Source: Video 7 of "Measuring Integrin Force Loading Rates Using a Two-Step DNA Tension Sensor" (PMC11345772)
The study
The authors build a DNA probe carrying a cRGD peptide, a ligand for integrins, to measure forces that single integrins apply. A hairpin in the probe opens above 4.7 pN (donor dye Cy3B turns on), and its duplex shears irreversibly above 47 pN (FRET signal to Atto647N turns on).

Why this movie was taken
It maps detected shearing events for one cell (cell #5), one of several shown this way. A live NIH-3T3 mouse fibroblast, seeded about 25 min before imaging on glass bearing sparse probes, is shown in greyscale by reflection interference contrast microscopy (RICM), which images the cell-substrate contact. Donor and FRET fluorescence were recorded in parallel but are not shown. Each red circle marks an automatically detected shearing event and appears at the frame of rupture. Printed boxes give frame number and running event count; axis numbers appear to be pixels. Imaging was at 0.1 Hz (nominally 10 s per frame); no clock or scale bar is printed. The image sits at different positions within a black border, probably from drift alignment (not stated).

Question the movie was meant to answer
Where and when are probe-shearing events detected relative to the cell?

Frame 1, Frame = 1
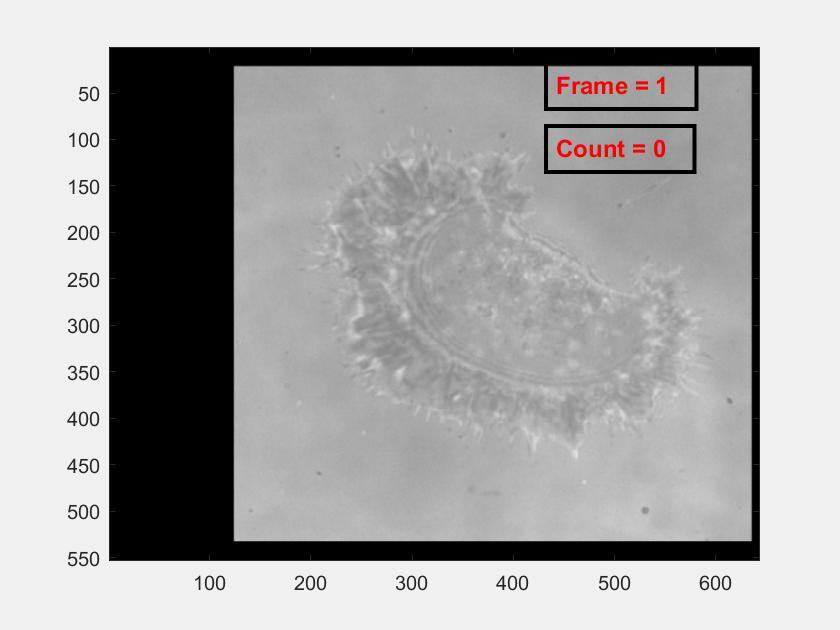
This NIH-3T3 fibroblast is spreading on glass where its integrins can grip cRGD on sparse DNA probes. In fibroblasts generally, actin polymerization pushes the edge outward, while adaptors such as talin and vinculin couple bound integrins to rearward-flowing actin and myosin contraction, so each bond is progressively loaded. Here, a load above 4.7 pN opens the probe's hairpin, and one above 47 pN shears its duplex irreversibly. The delay between the two steps gives the loading rate, but this movie maps only the shearing.

About 25 min after seeding, the cell is well attached but unevenly spread. A thin lamella wraps most of the perimeter, and its dark, radially streaked interference signal indicates close contact with the glass. Its fringe of fine spikes is probably filopodia, though some could be retraction fibres. The thicker cell body sits inside, bounded by curved fringes where the membrane probably slopes steeply away from the lamella. One flank has a smooth, concave edge with almost no lamella, so the cell may be beginning to polarize, which a single frame cannot establish.

The count is zero: no rupture has been detected yet. Integrins may already be pulling, since hairpin opening isn't shown and sparse probes sample few bonds.

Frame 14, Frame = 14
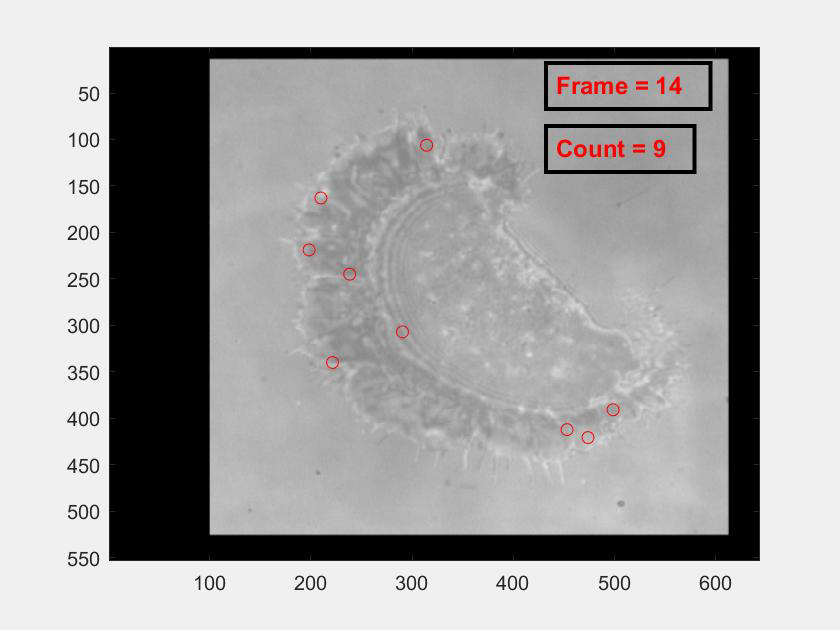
The fibroblast's integrins have now loaded some bonds past 47 pN: nine probe-shearing events are detected in about 130 s (nominal). None appears through frame 7, one by frame 10, then seven more by frame 12, spread around the lamella rather than in one patch. That could reflect a cell-wide rise in traction as adhesions mature and engage actin flow, but numbers are small and detection may contribute.

Measured against specks on the glass, the convex lamella advances, the cell body follows, and the concave flank retracts, which supports the earlier suspicion of polarization. Bright folds in the lamella, probably membrane lifting off in ruffles, give way to a broad, dark, closely apposed sheet.

Several ruptures lie on glass the main lamella had not covered at frame 1, so those bonds probably formed and were loaded within roughly two minutes. The ninth lies at the lamella–body boundary; none lies deep beneath the body or along the retracting flank.

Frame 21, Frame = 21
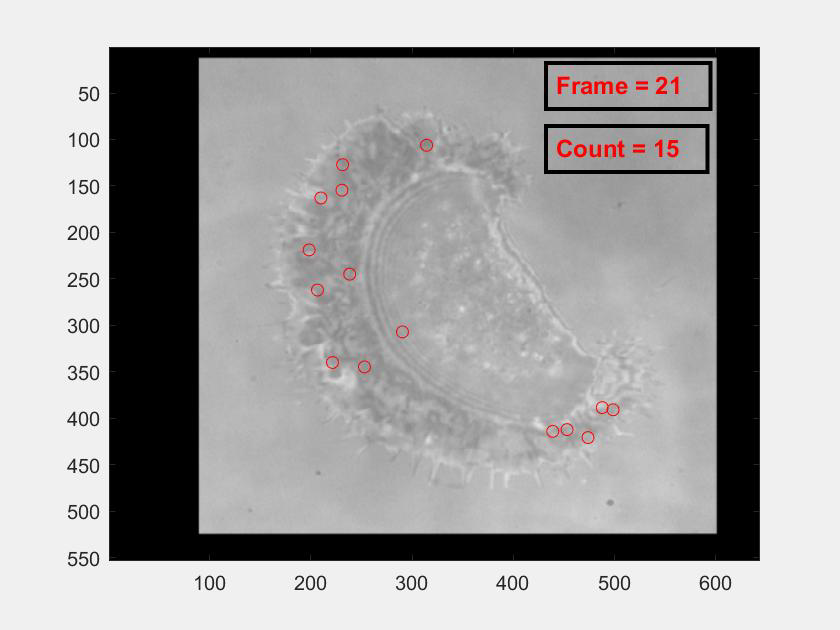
The fibroblast keeps loading integrin bonds past 47 pN, but intermittently: the count holds at nine through frame 16, then six more ruptures arrive, one at frame 17, three by frame 19 and two at frame 21. The earlier burst was therefore not sustained, which weakens a steady cell-wide rise in traction and fits adhesions loading and failing locally.

All six lie in the lamella or near its boundary with the body, behind the advancing edge. There, bonds have probably had time to engage flowing actin. Older circles are records fixed to the glass, so they sit deeper as the edge moves past them. Two new ruptures adjoin older ones; because shearing is irreversible, these are probably neighbouring probes under one adhesion, though duplicate detection is possible.

At one end of the concave flank the cell body withdraws, leaving a lobe whose nested fringes suggest lifted membrane. Contraction there may add load to nearby adhesions, yet the smooth flank itself still shows no ruptures, perhaps because it has few engaged integrins.

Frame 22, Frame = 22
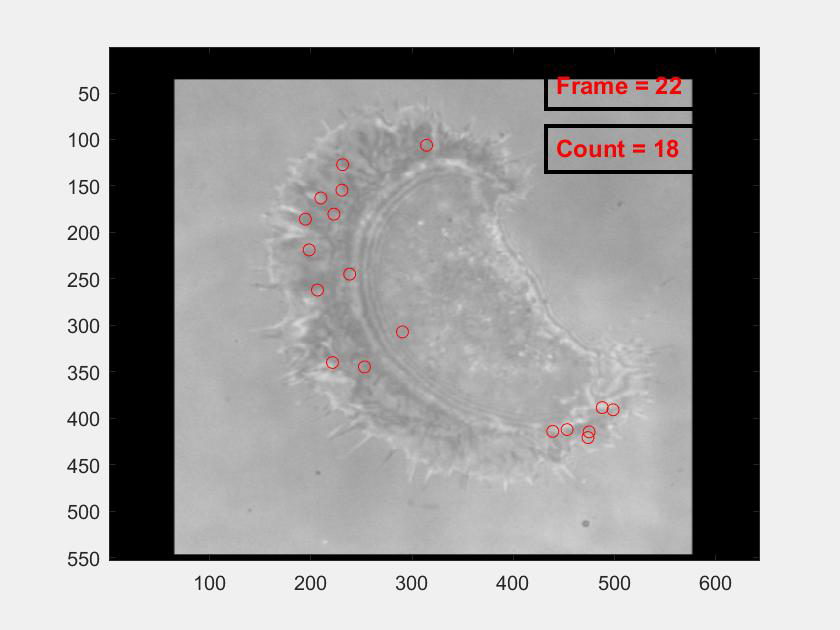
The fibroblast has three more detected ruptures between consecutive frames, taking the count to 18, but more time has probably passed than one frame interval. Two are in the leading lamella, one close behind the margin, on glass already covered at frame 21. That fits bonds formed under the advancing sheet and then loaded, probably by rearward actin flow. The third nearly overlaps an older event beside the lobe at one end of the concave flank; it may be a neighbouring probe under one adhesion, or the same one detected twice.

Against specks fixed to the glass, the convex margin and the body's fringes move outward while the concave flank draws inward, supporting polarized advance. The margin also changes from a smoother sheet to streaky folds and longer spikes, probably ruffles and filopodia. In this single step the body's front moves five to six times as far as in a typical earlier one, so acquisition probably paused for around a minute. The three ruptures therefore need not be a burst and could even mean slower shearing than in frames 17–21. The flank still shows no ruptures.

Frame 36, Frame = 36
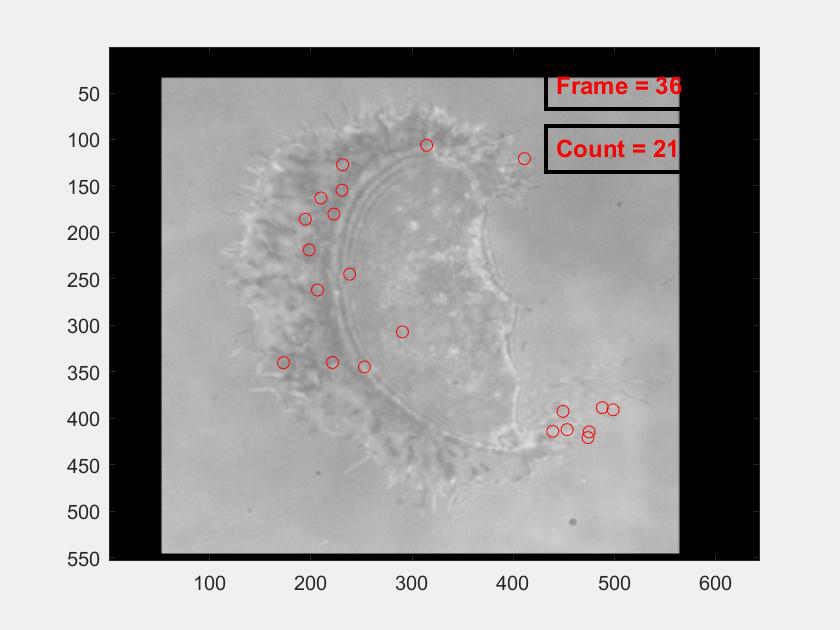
The fibroblast is now migrating, and shearing slows to three events, taking the count to 21. The interval is about 140 s nominally but probably longer, because the cell lurches by several frames' worth of movement at a few steps up to frame 31, as it did at frame 22. Relative to specks fixed to the glass, the convex margin and body advance together while the concave flank follows. The lobe at one end of that flank pulls back, leaving thin strands, probably retraction fibres, and older rupture records on nearly bare glass.

Two new ruptures lie at opposite ends of the flank, one in the withdrawing lobe at frame 26 and one at the other tip at frame 30. These corners probably concentrate tension as contraction pulls the rear inward, which supports the earlier guess about load at the lobe. Both appear just after such lurches, so their exact moments are uncertain. The flank between them still shows none.

The third, at frame 36, lies behind the leading margin on glass at or just outside the edge at frame 22. A bright ruffle there gave way to darker, closer contact first, so new integrin bonds probably formed and were loaded within minutes.

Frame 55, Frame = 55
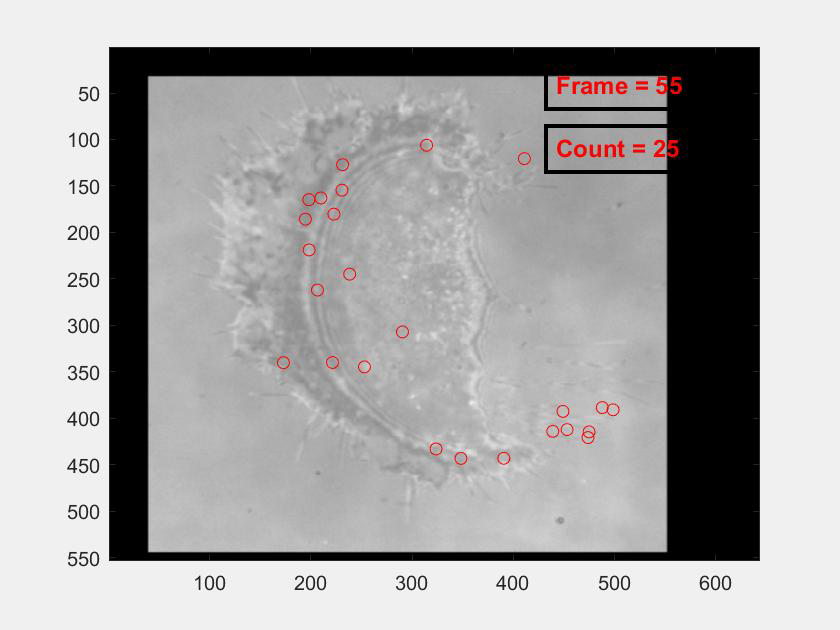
The fibroblast keeps migrating, but rupture remains rare and its location shifts: four events in about 190 s (nominal) take the count to 25. The first, at frame 40, lies in the front lamella beside older ruptures, again perhaps under a shared adhesion. The other three follow one another along the narrowing side lamella near the trailing corner where the lobe withdrew, at frames 42, 44 and 55, each farther forward and near the lamella–body boundary. There the margin draws inward and leaves thin strands, probably retraction fibres. Actomyosin contraction is probably loading the remaining adhesions as this side is pulled in, although three events cannot prove a travelling front of tension.

The leading margin still extends with spikes and ruffles, yet its newest territory shows no rupture, so protrusion alone does not ensure 47 pN loads on the sparse probes. The body's fringes advance faster than the margin, narrowing the front lamella and carrying the body over older records.

The rear flank follows but does not let go everywhere. It is drawn into a blunt cusp, from which a fine thread, probably a retraction fibre, reaches back to one spot on the glass and lengthens as the cell moves away. A small adhesion probably holds that spot, without a detected rupture.

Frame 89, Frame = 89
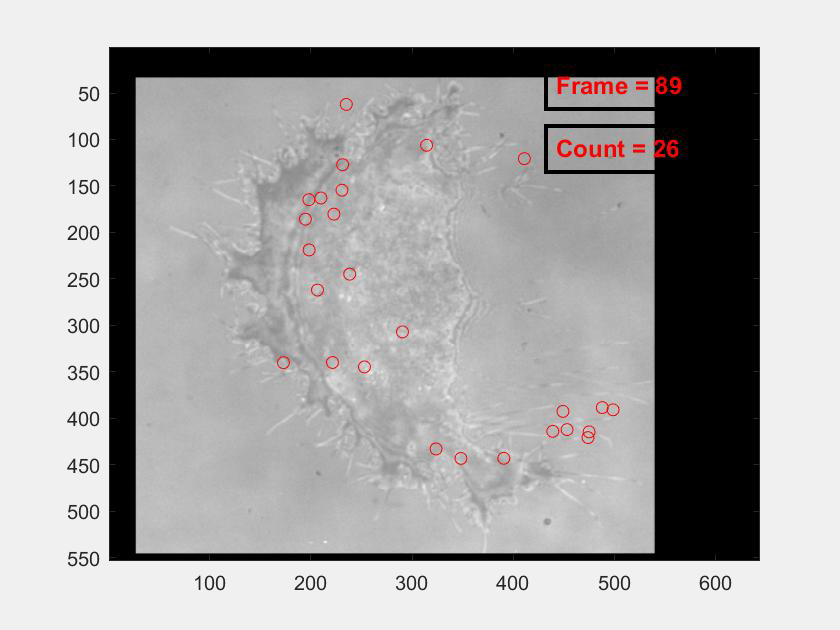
The fibroblast's front stalls and partly pulls back while its body keeps coming, and shearing almost stops: one new rupture appears at frame 56 (count 26), then none for about 330 s (nominal). That event lies in the ruffled margin at one shoulder of the front, which later withdraws and leaves the record on bare glass.

The bright ruffles collapse into a thin, dark, closely apposed lamella whose edge turns scalloped, with spikes at its points. Adhesions there probably hold while contraction bows the edge inward between them. A step to sharper focus at frame 79 makes spikes and fibres easier to see, but the scalloping precedes it. The body's fringes still advance and blur late on. The rear flank follows without ruptures and keeps its cusp, pointing at the same anchored spot, where short strands become visible. Near the trailing corner, a new dark lobe spreads sideways from about frame 72 without a detected rupture, so the earlier sequence along that side did not continue as a travelling tension front.

Tension evidently need not produce 47 pN ruptures on sparse probes. Bonds may release first or load less, though dye bleaching could also hide events.

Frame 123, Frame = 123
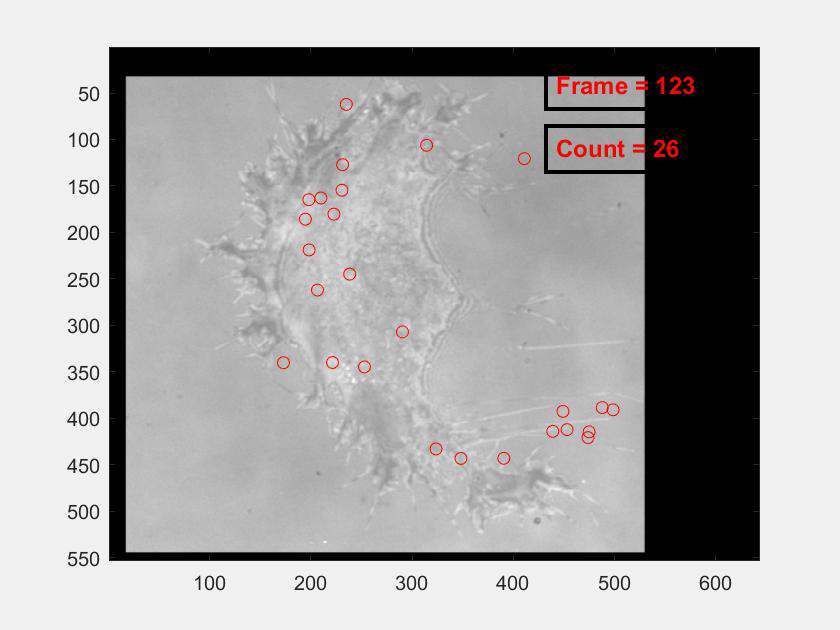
The fibroblast is remodelling its contacts without shearing probes: the count stays at 26 for another 340 s (nominal), about eleven minutes after the last rupture. The front lamella narrows and breaks into dark, spiked points separated by withdrawn edge, while the body's fringes creep outward behind it. A few adhesions probably hold these points as contraction draws in the margin between them. On the trailing-lobe side of the front, withdrawal exposes an old rupture record; at the opposite shoulder, the cell re-extends toward another.

The trailing-side lobe spreads sideways and becomes joined to the body by a thinner neck, so the two ends are probably pulling against each other. The rear flank bows into two arcs meeting at the cusp, and the strands at the spot behind it lengthen. That supports local anchorage there and qualifies my idea that this flank has few engaged integrins.

A stalled front meets few fresh probes, which could help explain the silence, but the lobe reaches new glass without ruptures too. Lower bond loads, earlier release, binding to cell-deposited matrix or dye bleaching remain possible.

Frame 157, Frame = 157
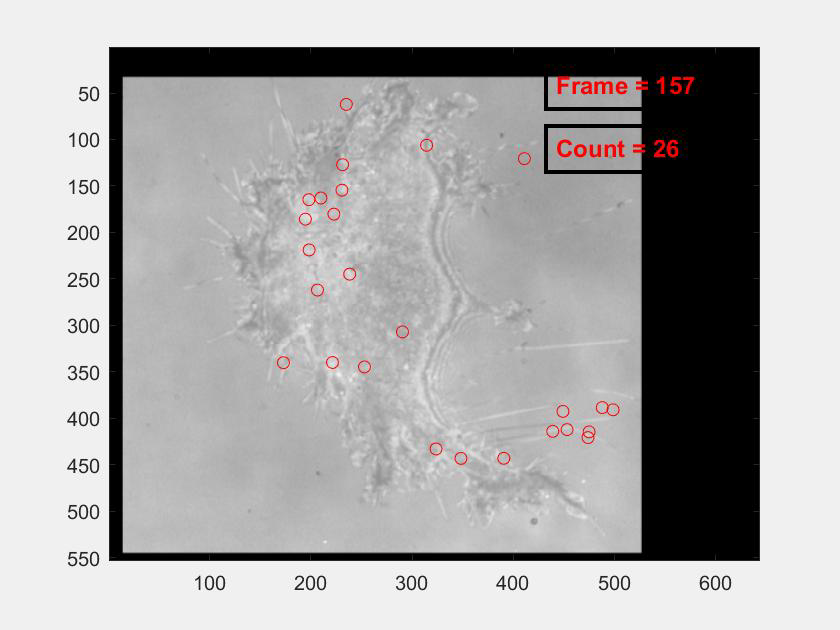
The fibroblast is losing its front–rear polarity, and still no probe shears: the count remains 26, about 17 min (nominal) after the last detected rupture. Much of the scalloped front lamella draws back, most clearly on the side toward the trailing lobe, leaving longer, straight strands on the glass, probably retraction fibres with some filopodia, while the body's contact zone fills the space behind it.

The rear stops following. Its cusp is drawn into a thicker tether ending in a small spiky patch, which forms by about frame 137 at the spot the fine thread marked earlier and then persists. The cell is probably re-extending along the old retraction fibre, which supports lasting anchorage at the cusp. The arcs on either side edge slightly outward, and their fringes multiply and sharpen, suggesting a more even membrane slope there. The trailing lobe stretches lengthwise beyond its neck.

The cell's contact area hardly changes overall, so opposed protrusions probably balance contraction and stall migration. The rear patch is probably touching glass the cell crossed earlier, where probes may already be sheared or masked by matrix, but bleaching remains equally possible.

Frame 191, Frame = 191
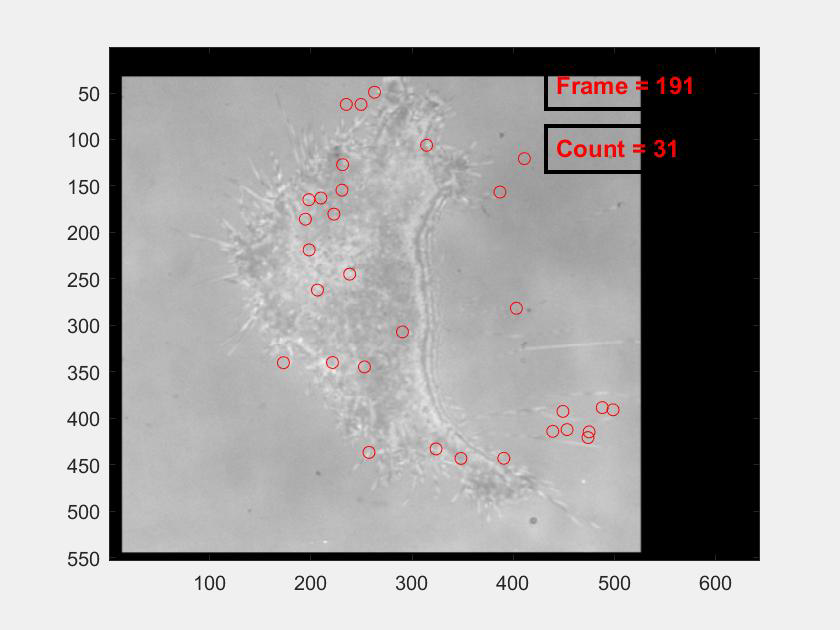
The fibroblast frees its rear and pulls in, and probe shearing resumes: five ruptures at frames 158–176 take the count to 31, then none follow. Three precede the release, at the front margin near the tail, at the tip of the rear corner opposite the tail, and at the front shoulder beyond it. Ruptures so far apart suggest rising cell-wide contraction, a guess.

The most telling one lies at the spiky rear patch. Cusp, tether and patch are intact at frame 174. At frame 175 the rupture is recorded just as the patch's outer part leaves the glass and the cusp starts to recoil; the tether thins through about frame 177, and by frame 180 one smooth concave rear remains. The anchor thus began to give way while the tether was still attached, and some integrin bonds there bore more than 47 pN. The fifth follows at the shoulder at frame 176. Contact area falls by about an eighth between frames 173 and 179.

This corrects my suggestion that bleaching or spent probes were equally likely at that patch: at least one intact, detectable probe remained. The rear corner then retracts, baring its record, and the trailing lobe shrinks to a spiky tail with a thin strand. The front grows a denser fringe of spikes, probably filopodia, but its margin does not advance.

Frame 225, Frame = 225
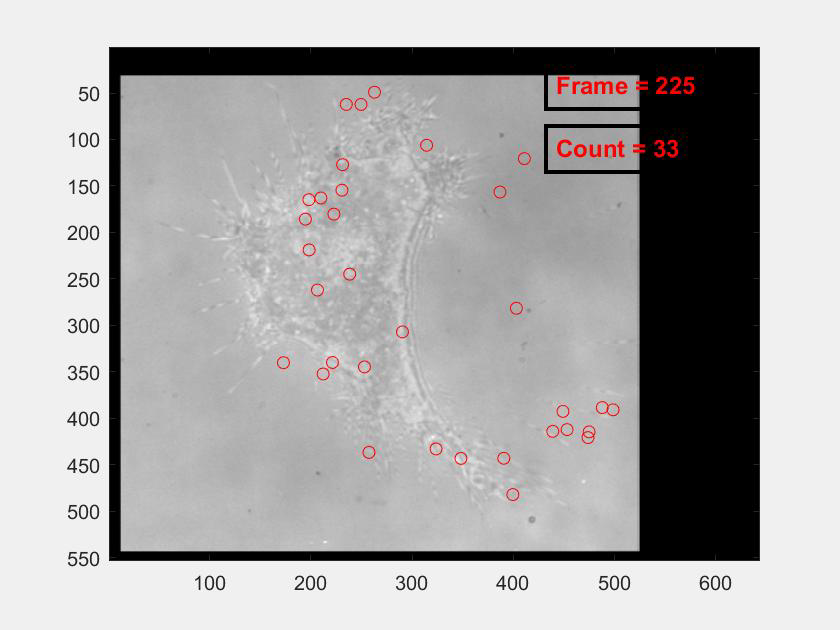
The fibroblast draws its rear in while its front barely advances, so the cell narrows and its contact area shrinks by about a sixth. Its integrins shear only two more probes in about 340 s (nominal), taking the count to 33. Both ruptures lie where the cell is withdrawing. One, at frame 202, sits on the front margin toward the tail, beside older events, as that side pulls inward; the other, at frame 216, lies at the edge of the trailing tail as it thins. Contraction there is probably concentrating load on the few remaining adhesions, as at the corners earlier.

The smooth rear flank sweeps forward without a rupture, its edge now reaching a record formerly well beneath the body. The front's dense spiky fringe thins into fewer, longer strands, some lengthening outward and probably filopodia, others probably retraction fibres. The fringe therefore has not become an advancing lamella: the cell has a front–rear shape, but rear retraction outpaces protrusion.

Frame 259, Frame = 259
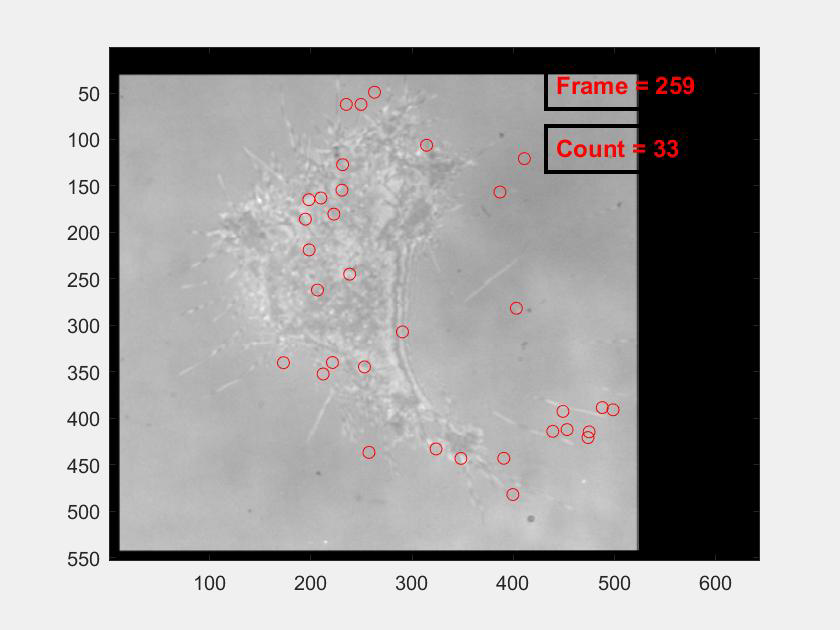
The fibroblast goes on thinning its tail, but its integrins shear no more probes: the count stays at 33 for about 340 s (nominal). Contact area keeps shrinking until about frame 240 and then recovers slightly. The trailing tail thins and shortens, leaving its outermost rupture records on nearly bare glass, and the smooth rear flank edges only a little further forward. This qualifies my earlier idea that load concentrates on the tail's last adhesions: here they probably slipped, disassembled or released at lower force, or held few intact probes.

At the front, the strands lengthen and thin without a sustained lamella behind them, although small dark patches develop at the most advanced front point and at the rear corner opposite the tail, suggesting local re-spreading into closer contact. No rupture follows within the interval.

On glass behind the cell, fine strands left since the trailing corner withdrew fade in and out near the oldest records. From about frame 245 another appears close to where the rear patch had been, and by frame 259 it lies at a steeper angle. These are probably loosely attached retraction fibres that swing and move in and out of the thin layer near the glass, so they are unlikely to carry steady tension.

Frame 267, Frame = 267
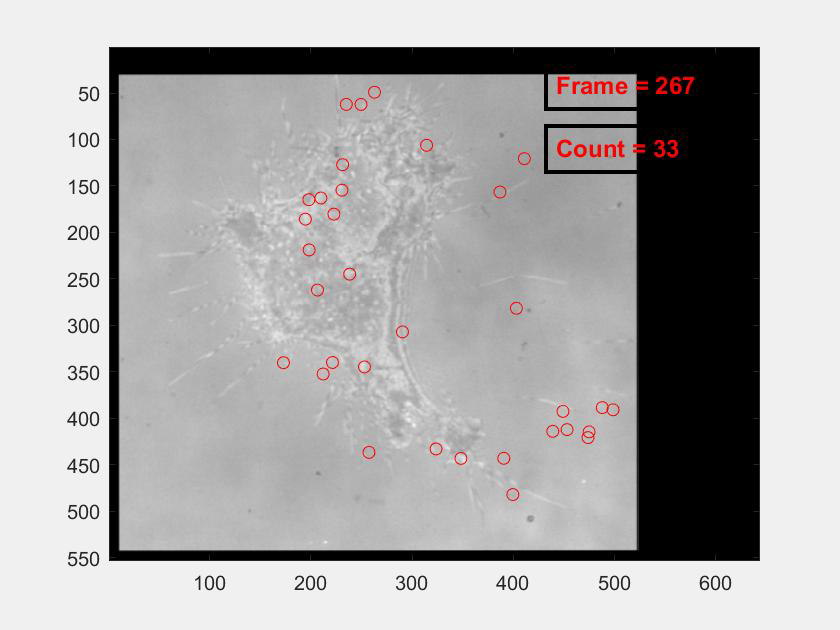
The fibroblast reshapes its contacts without shearing another probe: the count stays at 33 for another 80 s or so (nominal). Along the front, the margin tailward of the most advanced point brightens and then draws inward, while the point keeps its dark, closely apposed patch. The edge between anchored points thus becomes more scalloped, probably because adhesions at the points resist contraction between them. Similar dark patches sharpen in the rear corner opposite the tail and in the tail itself, and darker zones grow beneath the body. The ventral membrane has probably settled nearer the glass, but closer contact evidently need not bring 47 pN loads on intact probes.

Behind the cell, the oblique strand turns step by step to shallower angles and looks bent by frame 267, while a second straight strand reappears for a few frames from 263, along a line that a fibre occupied much earlier. That supports loosely attached retraction fibres drifting near the glass.

